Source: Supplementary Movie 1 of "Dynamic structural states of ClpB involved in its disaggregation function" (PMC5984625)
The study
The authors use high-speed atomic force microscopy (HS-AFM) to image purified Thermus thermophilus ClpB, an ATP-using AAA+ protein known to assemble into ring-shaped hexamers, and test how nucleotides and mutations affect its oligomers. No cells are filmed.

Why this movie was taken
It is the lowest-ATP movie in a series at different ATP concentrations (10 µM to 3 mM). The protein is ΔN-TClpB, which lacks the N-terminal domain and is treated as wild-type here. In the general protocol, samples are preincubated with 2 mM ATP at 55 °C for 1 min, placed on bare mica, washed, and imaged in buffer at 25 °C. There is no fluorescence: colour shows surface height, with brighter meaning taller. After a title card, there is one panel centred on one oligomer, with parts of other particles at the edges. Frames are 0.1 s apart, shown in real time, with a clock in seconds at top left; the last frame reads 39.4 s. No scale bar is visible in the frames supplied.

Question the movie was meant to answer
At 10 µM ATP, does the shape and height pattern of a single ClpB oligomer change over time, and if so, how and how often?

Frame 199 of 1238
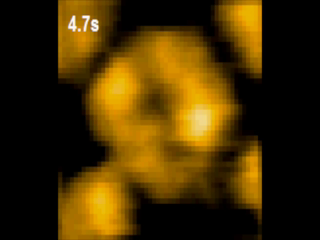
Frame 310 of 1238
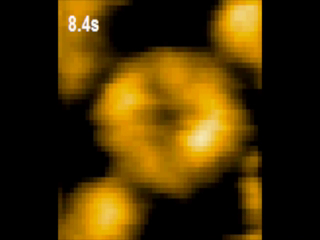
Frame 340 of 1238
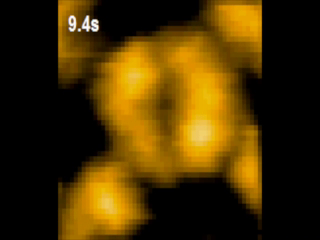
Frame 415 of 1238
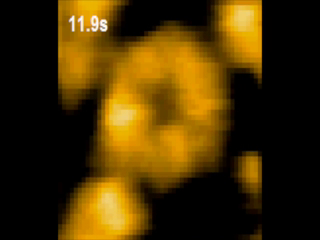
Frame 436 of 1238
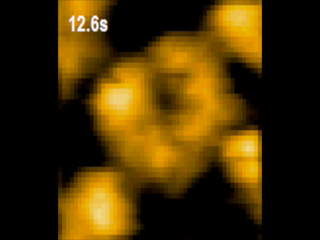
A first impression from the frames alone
Lasting high sites fall on one roughly sixfold set of positions, and each lasting relocation is one step clockwise. Seen, by eye on the contact sheets: measured clockwise from the top of the image, the peaks sit near 110° and 290° at 14.6 s, near 165° and 345° at 28.7 s, and near 60° and 170° in the crescent at 37 s, with a lesser knob near the top. These angles are within about 15° of a single grid spaced by 60°. Both lasting relocations go one step clockwise, two peaks together the first time and one peak alone the second. Inference: seams may move to the next subunit interface inside a fixed hexamer. The second move is the more telling one, because turning the whole ring would have moved both peaks, and one stayed. The first move could still be a whole-ring turn, and mica's own sixfold lattice could favour 60° resting angles. Two moves in the same direction are far too few to show a bias.

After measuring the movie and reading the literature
Ring's high spots relocate, without proven stepping
On one filmed ClpB ring the tall spots sit still for seconds and then reappear elsewhere, twice; the second time one tall spot gives way to a neighbouring site while the opposite one ends where it was, but one ring and two moves cannot show a fixed sixfold grid or a preferred direction.

What could not be tested comes first: no subunit is labelled, so a moving seam and a turning ring cannot be told apart in the first move; and the test of a common grid came out no better than chance.

One ClpB ring at 10 µM ATP keeps two opposite high spots for seconds, passes through about 9 s of nearly level ring, and regains two high spots elsewhere (1 event). Later the pattern changes again (1 event). These relocations are real; the question is whether they are steps on one sixfold grid.

The picture is stretched vertically about 1.3 times. Corrected, the pairs lie at 114/288, then 171/333, then 195/62 with lesser peaks at 133 and 350. They miss the best 60-degree grid by 17-21 degrees. Only about three orientations are independent, so random ones fit within 15 degrees about half the time. Faint knobs of the round ring fix a sixfold phase in only 1 of 5 time blocks, so they cannot decide, and a grid is neither shown nor excluded.

The second move partly supports the reader, against my first reading. Bottom and upper right are the two highest of four sites in 35 of 35 frames after and 0 of 16 before. Corrected for neighbouring particles, the top falls by about 103 units, upper right rises by about 122, and bottom is unchanged. Upper right lies 66-74 degrees clockwise of the old top peak. But the old top is still a distinct peak in 34 of 35 frames, a third site also rises, and bottom vanished for about 0.3-0.4 s just before. So it is a shift of prominence, not a clean step, though a simple whole-ring turn does not explain it well.

Direction is not established. An opposed pair on a hexamer has only three axes, so any move looks like one step one way or the other. By the shortest route, 3 of 4 relocations measured are clockwise; Movie 2 goes the other way and Movie 4 has none lasting.

The paper already says that protruding protomers change after a round interval, that each protomer can go up and down, and that no clear rotary seam shift was seen. Fig. 2a appears to show this ring, but ends before the second move. Random order was reported for Abo1. Reversible protomer height change in this ring is the best account, about 70%; neighbour-by-neighbour seam movement about 15%. New are only angles and one swap, in one ring.

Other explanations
1) Seam moves to the next interface, clockwise, in a fixed hexamer (reader): about 15%, raised after a check. It overlaps with the best explanation: it adds neighbour order and direction. For: second-move swap; first-move +70/+49; Movie 3. Against: old top remains a distinct peak in 34 of 35 frames and a third site rises; grid test not above chance; Movie 2 opposite by the shortest route. An opposed pair on a hexamer has three axes, so +60 and -120 look the same and any change is one step one way or the other.
2) Whole ring turned: about 10%, for the first move only. Subunit identity is lost in the 9 s round interval and the ring can turn a little. For the second move it is disfavoured because bottom ends where it was, although bottom's 0.3-0.4 s dropout means continuity is not unbroken.
3) Imaging artefact as whole cause: about 5%. Stretch, filtering, overall brightening (neighbours 506 to 535) and centring enlarge the errors, but neighbour-corrected site changes remain.
4) Mica pinning: not shown; resting angles 90/272 and 101-114/284-288 differ by 11-24 degrees.

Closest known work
Nearest: PMC5984625 (opened), the source: reports change of the two protruded positions after a round interval and no clear rotary shift. Left as new: measured angles, and the single swap of the two highest sites at 34.6 s, one event. PMC6917787 (opened, passages): HS-AFM of the Abo1 hexamer; individual subunits drop, in random order over multiple molecules; different protein, lowered rather than raised subunits. PMC8376356 (opened, passages): static 3D models from the ClpB HS-AFM images, slippage around the seam. PMC13640644 (abstract only available): Hsp104 biased stochastic transitions at interfaces rather than a rigid rotary sequence. PMC6546751 (not opened, abstract in search): ClpB cryo-EM translocation.

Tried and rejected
My first report called the second move 'misread'; a check went against that and it is withdrawn. The off-lattice argument is withdrawn (phase coherent in 1 of 5 blocks). Matched-filter centring drifts when the left side dims; replaced by ellipse and pore centres, which still differ by up to 40 degrees. Native-pixel estimates for Movies 2-4 unreliable; 1.25 assumed. Colour not converted to nm. Repeated decoded frames are only in the title/first-frame hold. A 45-degree grid fits slightly better than 60 (10.5/6.0 against 21/17), but a finer grid is easier to fit. In 27.7-32 s the fixed windows do not follow ring drift (top is a local peak in 12 of 44 frames), so the comparison uses 32.6-34.2 s. Movies 5-9 not opened.

